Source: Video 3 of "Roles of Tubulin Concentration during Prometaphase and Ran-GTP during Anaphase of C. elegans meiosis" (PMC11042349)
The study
The authors film oocytes and meiotic embryos inside anaesthetised C. elegans worms by spinning disk confocal microscopy, and study how the meiotic spindle forms without centrosomes and where soluble proteins the size of tubulin are found during the divisions.

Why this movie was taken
It follows a tubulin-sized probe together with the endoplasmic reticulum (ER) in −1 oocytes (the most mature prophase-arrested oocytes), without a microtubule drug. Four panels: GFP::GCN4-pLI (green, top left), a GFP tetramer of about 128 kD, close in size to a tubulin dimer but not expected to bind tubulin-specific sites; HALO::ER (magenta, top right), the ER; mCh::histone (red, bottom left), chromosomes and also non-chromosomal histone in the nucleus; and the three combined (bottom right). The methods give 30 s between frames for such movies; no clock or scale bar is visible in the frames seen.

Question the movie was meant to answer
How is the tetrameric GFP distributed between the nuclear or spindle region and the cytoplasm over time, and how does this compare with the arrangement of the ER?

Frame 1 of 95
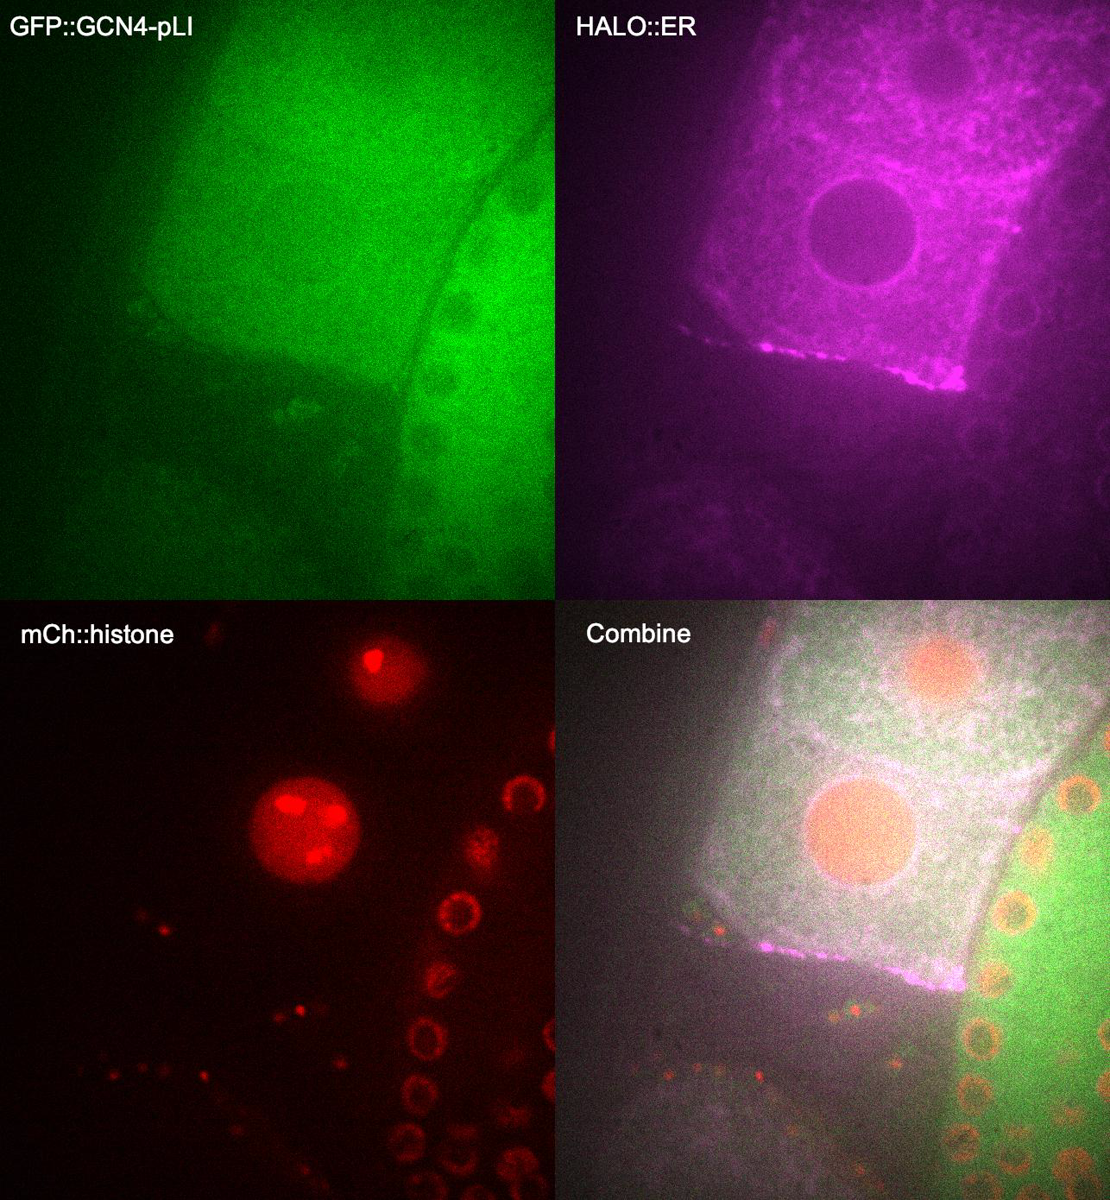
The proximal gonad works as an assembly line: germ cells leave the distal syncytium, grow into oocytes arrested in meiotic prophase, and wait in single file for ovulation into the spermatheca. Normally a sperm-derived signal releases the −1 oocyte from arrest, its nuclear envelope breaks down, and microtubules build a spindle around the chromosomes without centrosomes. This experiment asks where a soluble, tubulin-sized protein goes when that barrier fails, and whether the ER shapes its distribution.

The large central cell is the −1 oocyte, with a younger oocyte behind it and distal germline nuclei alongside, their chromatin forming rings probably around nucleoli. The −1 oocyte is still arrested: the ER marker outlines a smooth, unbroken nuclear envelope and a fine network through the cytoplasm. mCh::histone fills the round nucleus, with about three condensed chromosome masses in this plane, probably some of the six bivalents. The tetramer is spread through the ooplasm and shows little contrast at the nucleus, at most slight exclusion, although distal germline nuclei stand out as darker discs. So there is no nuclear enrichment yet. Small histone spots beyond the oocyte's proximal edge are probably sperm chromatin.

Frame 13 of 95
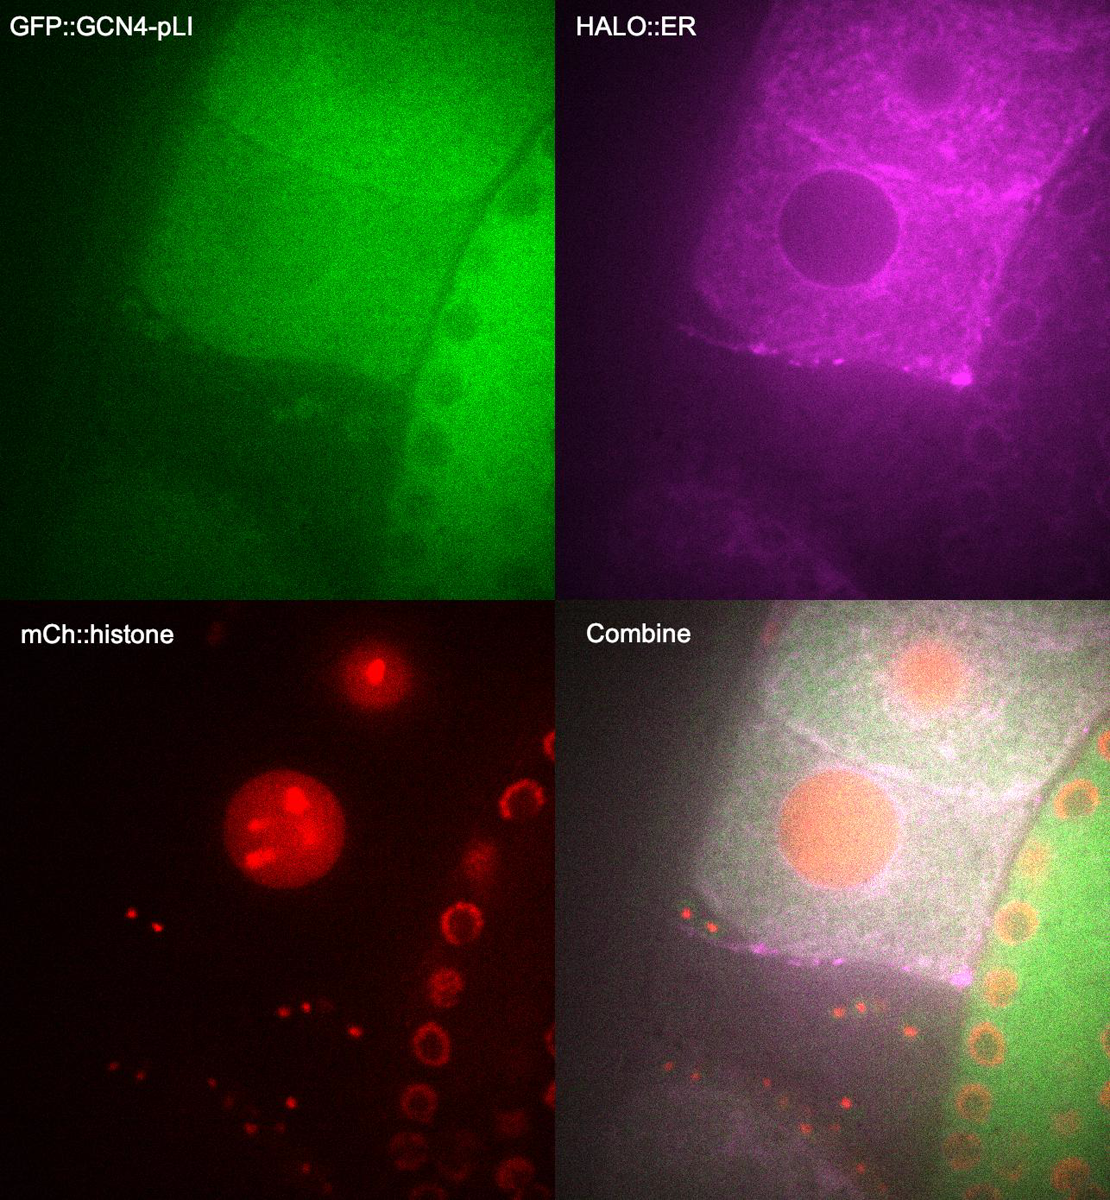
The −1 oocyte stays in prophase arrest over these roughly six minutes, with its nuclear barrier still holding: the ER-marked envelope is a smooth, closed circle, and non-chromosomal mCh::histone remains inside with a sharp edge. The tetramer shows no enrichment at the nucleus, where it is barely distinguishable from the ooplasm, so nothing suggests that tubulin-sized proteins have begun to accumulate there.

Inside, the bivalents are not fixed in place. Different condensed masses pass through the plane, up to about four at once, without gathering into one group, probably through slow movement within the nucleoplasm combined with a changing optical section. The nucleus also shifts by a fraction of its diameter toward the oocyte side opposite the distal germline, mostly late in the interval. Oocyte nuclei are known to migrate before envelope breakdown, but this small shift could also be tissue settling. Its wider profile may be a section nearer its equator, since the younger oocyte's nucleus and the presumed sperm change focus too; true swelling is unproven.

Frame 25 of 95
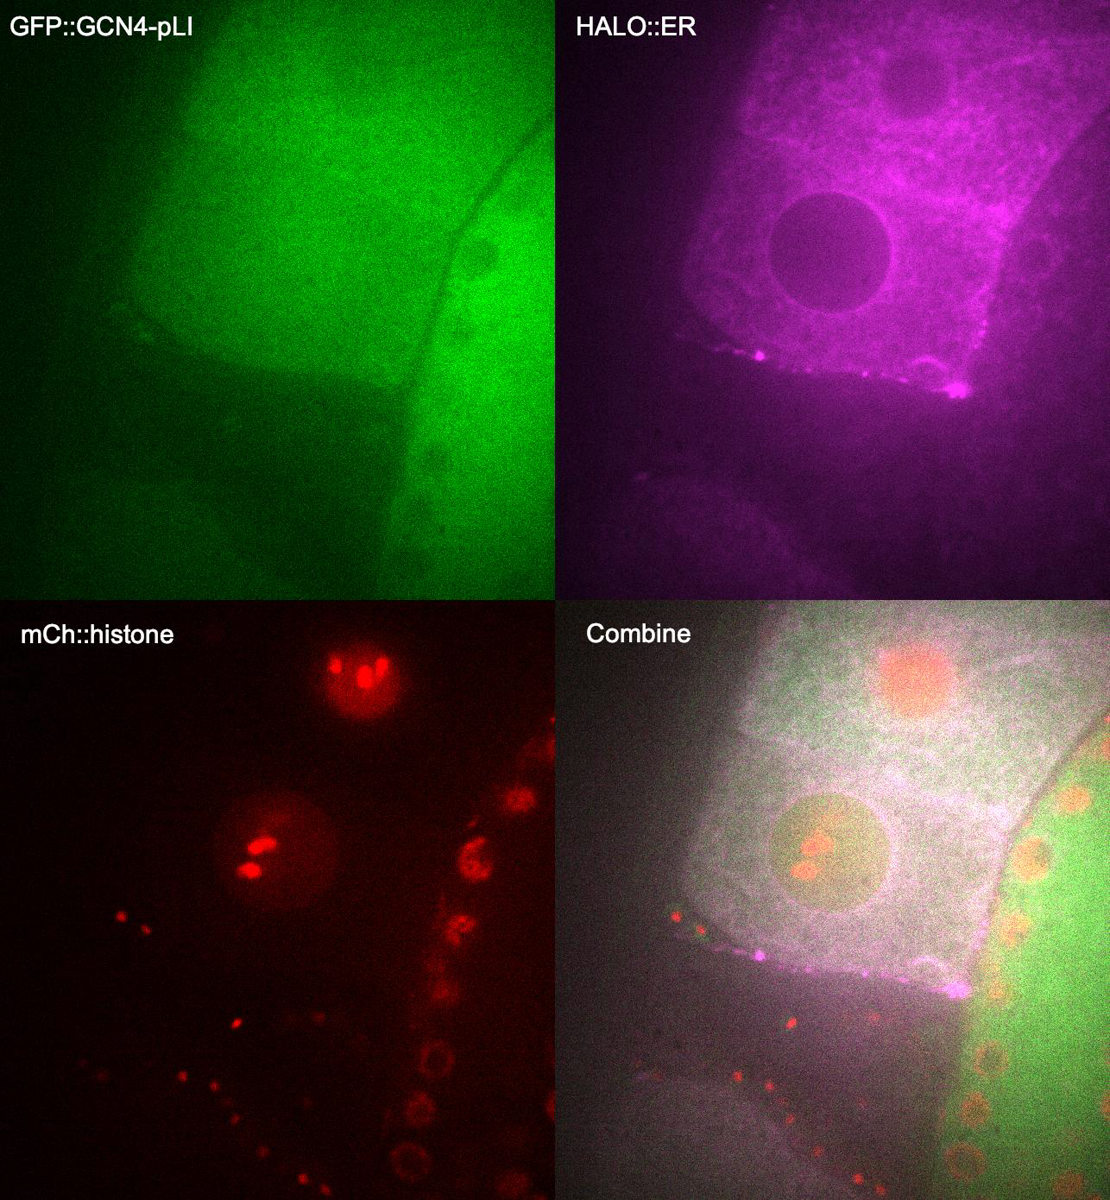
The −1 oocyte is leaving prophase arrest: its nuclear barrier has become leaky before its membranes come apart, and molecules now cross it both ways. Non-chromosomal mCh::histone stays high for about four minutes, begins to fall, then drops to roughly a quarter of its earlier excess within about the last two. The younger oocyte's nucleus stays bright and the −1 nuclear profile keeps its width, so bleaching or a focus shift is an unlikely cause. Free histone is probably escaping through disassembling pore complexes or small membrane gaps and diluting into the large ooplasm, yet the ER marker still traces a smooth, closed outline at this resolution.

The tetramer rises in the nucleus as histone leaves. It begins a few percent dimmer than the adjacent ooplasm, draws level about four minutes in, and ends about 5% brighter just inside the envelope and 8–10% brighter in the centre; the younger nucleus shows no sustained rise. The nucleus is thus already a little richer in tetramer than the ooplasm, which simple mixing would not produce. The ER is still largely excluded from the interior, so missing organelles could leave more room there for soluble protein.

The bivalents, scattered until the leak starts, now lie closer together, with two bright masses in this plane off the nuclear centre. This could be early gathering, although the optical section also changed.

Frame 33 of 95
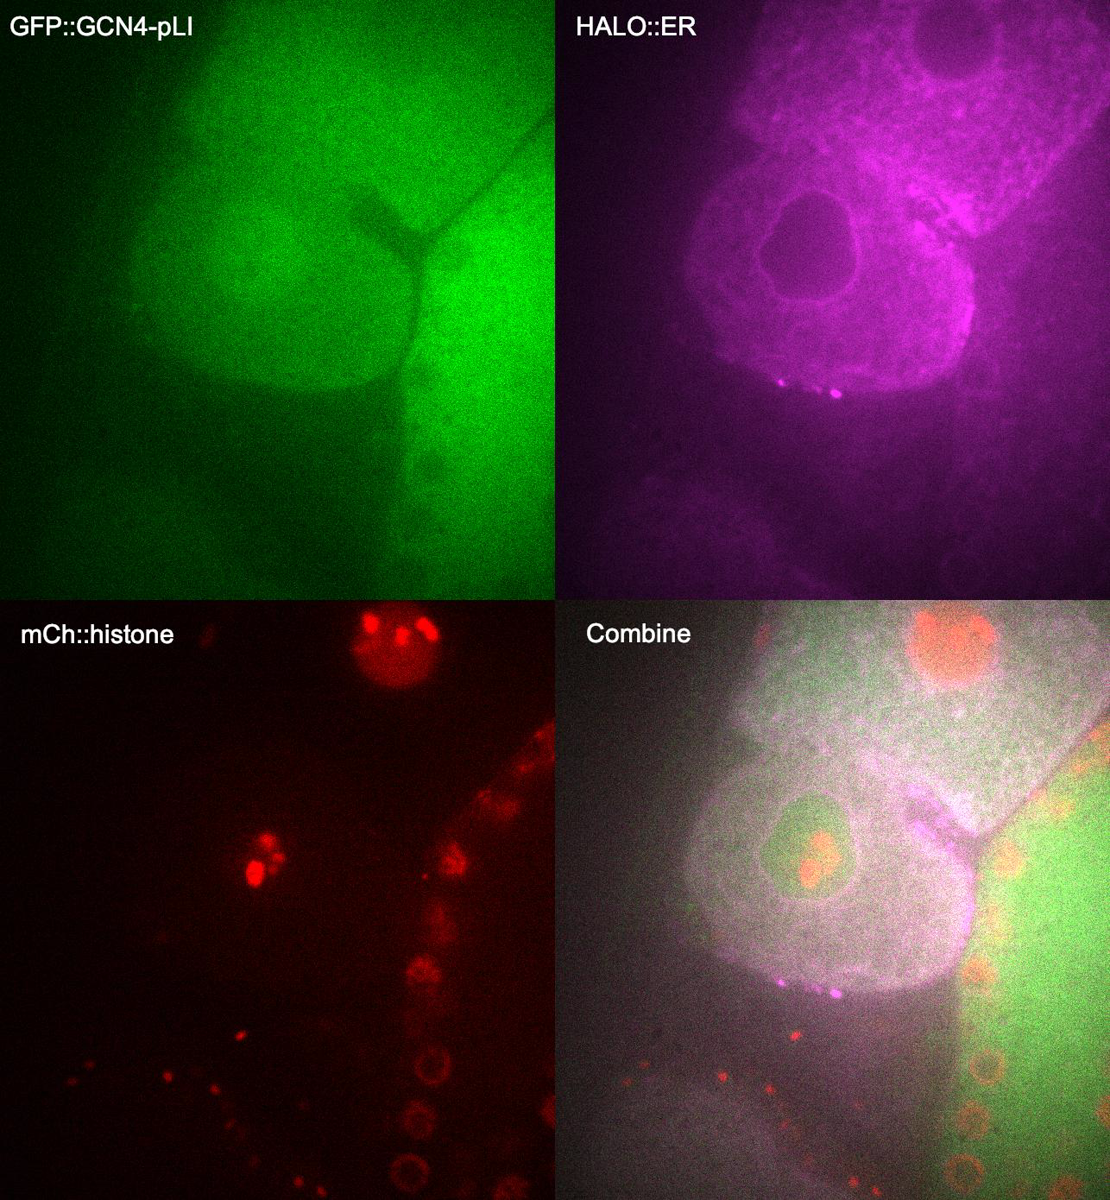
The −1 oocyte is turning its former nucleus into a compartment where the soluble tetramer concentrates, while membrane still surrounds it. The last free histone fades to the ooplasm level within about the first minute or two, a state used elsewhere to mark the start of envelope breakdown [PMC7328010]. The tetramer excess, already present as histone drained, keeps growing to more than 10% just inside the envelope and about 17% at the centre. Enrichment therefore builds alongside the leak rather than waiting for histone to leave. Because the probe should not bind tubulin-specific sites, it probably reflects volume: the space excludes ER and probably other organelles, leaving more room for soluble protein. Active import or weak binding remain possible.

The ER-marked envelope stays nearly continuous, but its diameter falls by about a tenth over the first three minutes while it is still round, and it becomes angular in the last minute or so. This suggests loss of nuclear volume or mechanical support, although the plane shifts too. The bivalents now form a tight, off-centre cluster of about four masses, strengthening the case for gathering. In the last minute or two the oocyte rounds up and pulls back from its neighbours at one corner, consistent with cortical contractility during maturation; it has not visibly been ovulated.

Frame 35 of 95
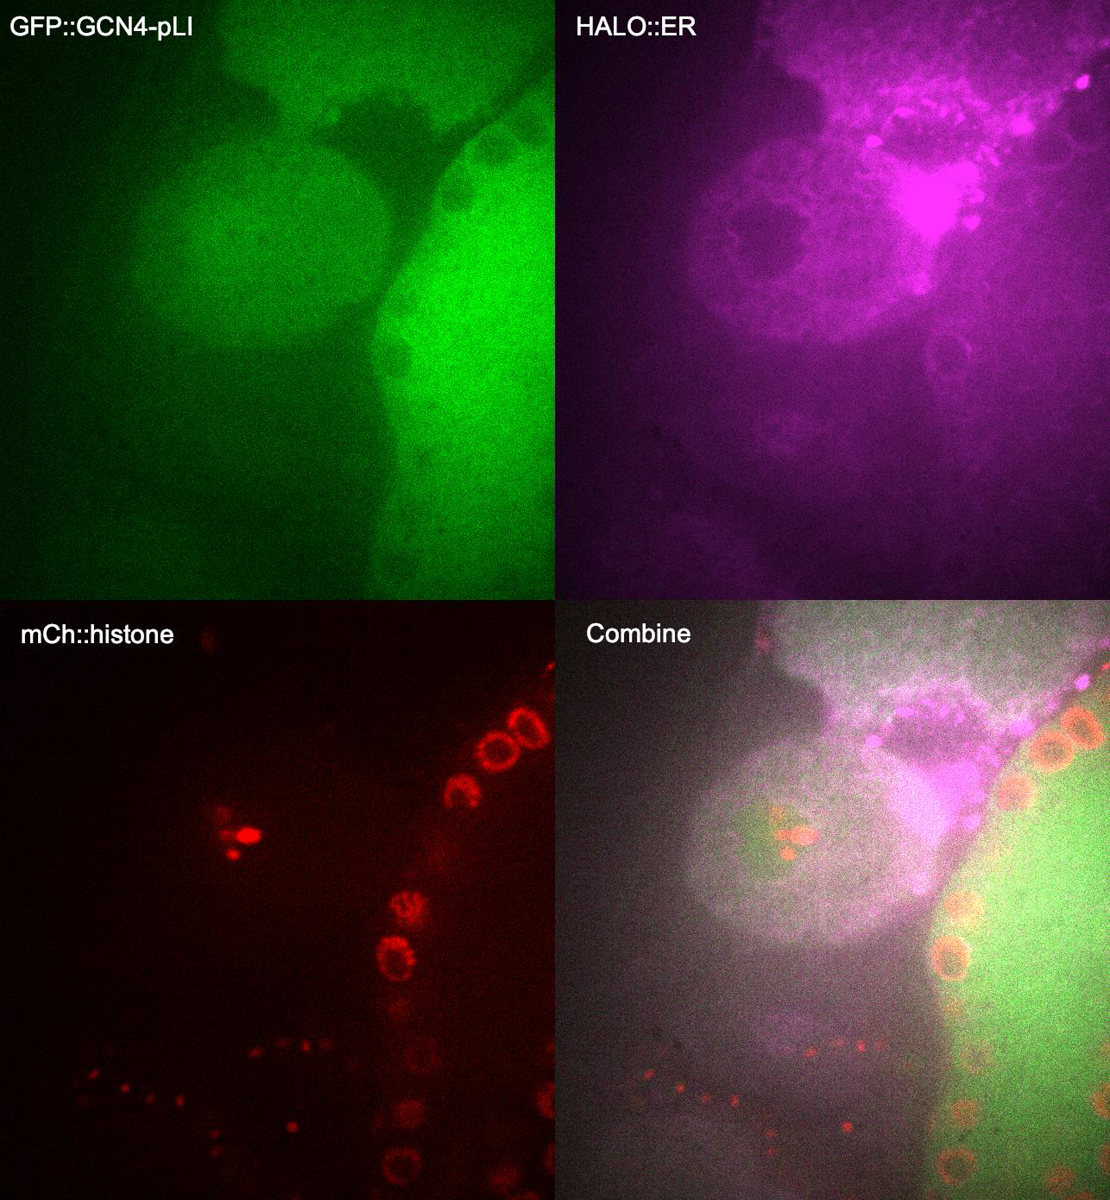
The −1 oocyte is entering ovulatory movements just as its nuclear membranes begin to lose their form. Within a minute it rounds up further and the gap separating it from the younger oocyte widens. ER-marker-rich, tetramer-poor material gathers there, possibly bunched sheath cell tissue, though its identity is unproven. Sheath contraction is known to drive ovulation, but the oocyte has not visibly entered the spermatheca.

The ER-marked envelope is round and nearly continuous again midway, so the earlier angular outline probably reflected temporary deformation rather than lasting collapse. It then becomes fainter, scalloped and apparently interrupted, consistent with real membrane breakdown, although the younger oocyte's nucleus leaving the plane shows that the section also shifts.

The tetramer remains enriched in the ER-poor space, but more weakly and diffusely at the end, so enrichment does not require a smooth envelope. The bivalents remain grouped, now near this region's edge; movement between channel exposures could contribute to that offset.

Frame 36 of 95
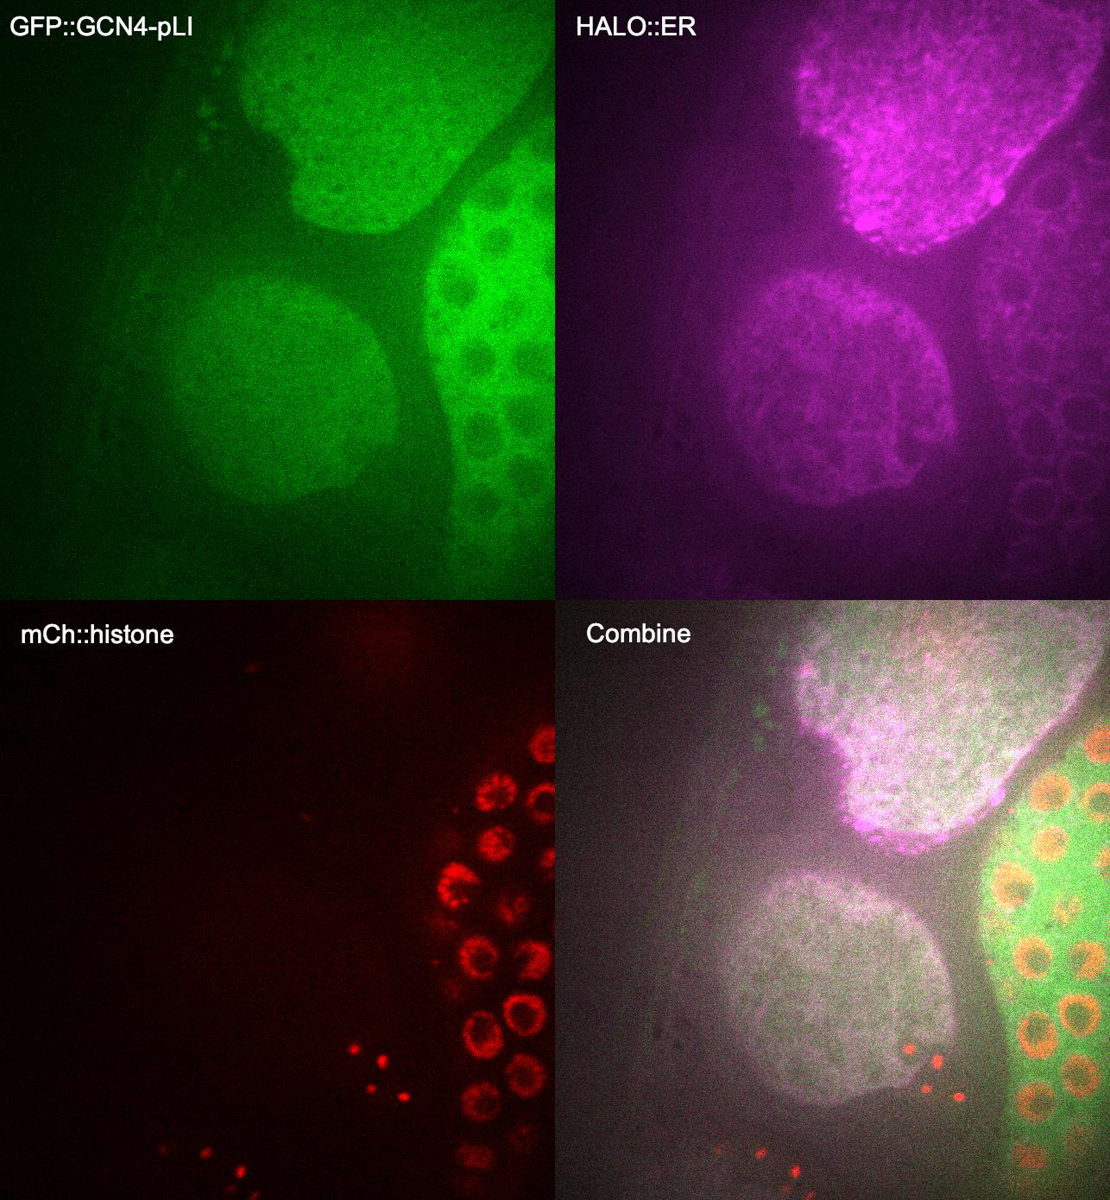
The −1 oocyte and its younger neighbour are carried together along the tube toward the presumed sperm, probably by contraction of the surrounding gonad during ovulation. The −1 oocyte's profile advances by more than half its own diameter in one frame, but the younger oocyte's leading edge advances almost as far, so the space between them stays narrow and the oocyte has not simply left its neighbour. Presumed sperm chromatin that lay beyond the −1 oocyte's proximal edge now sits against a notch in its margin. Sheath cells push the oocyte while the most proximal ones are thought to draw the spermathecal neck over it [PMC6473838], so the notch may be where spermathecal tissue or sperm press in. Full entry is not shown, because no marker labels the spermathecal wall.

A refocus contributes: a sheet of other distal germline nuclei appears, the younger oocyte's nucleus is only a histone haze, and the −1 oocyte's smaller round profile is probably a section nearer its surface. Neither the bivalents nor the ER-poor space is visible there, so its nearly even tetramer signal does not mean that enrichment ended. Its ER looks coarser and patchier, possibly the start of meiotic reorganisation, or simply a different depth.

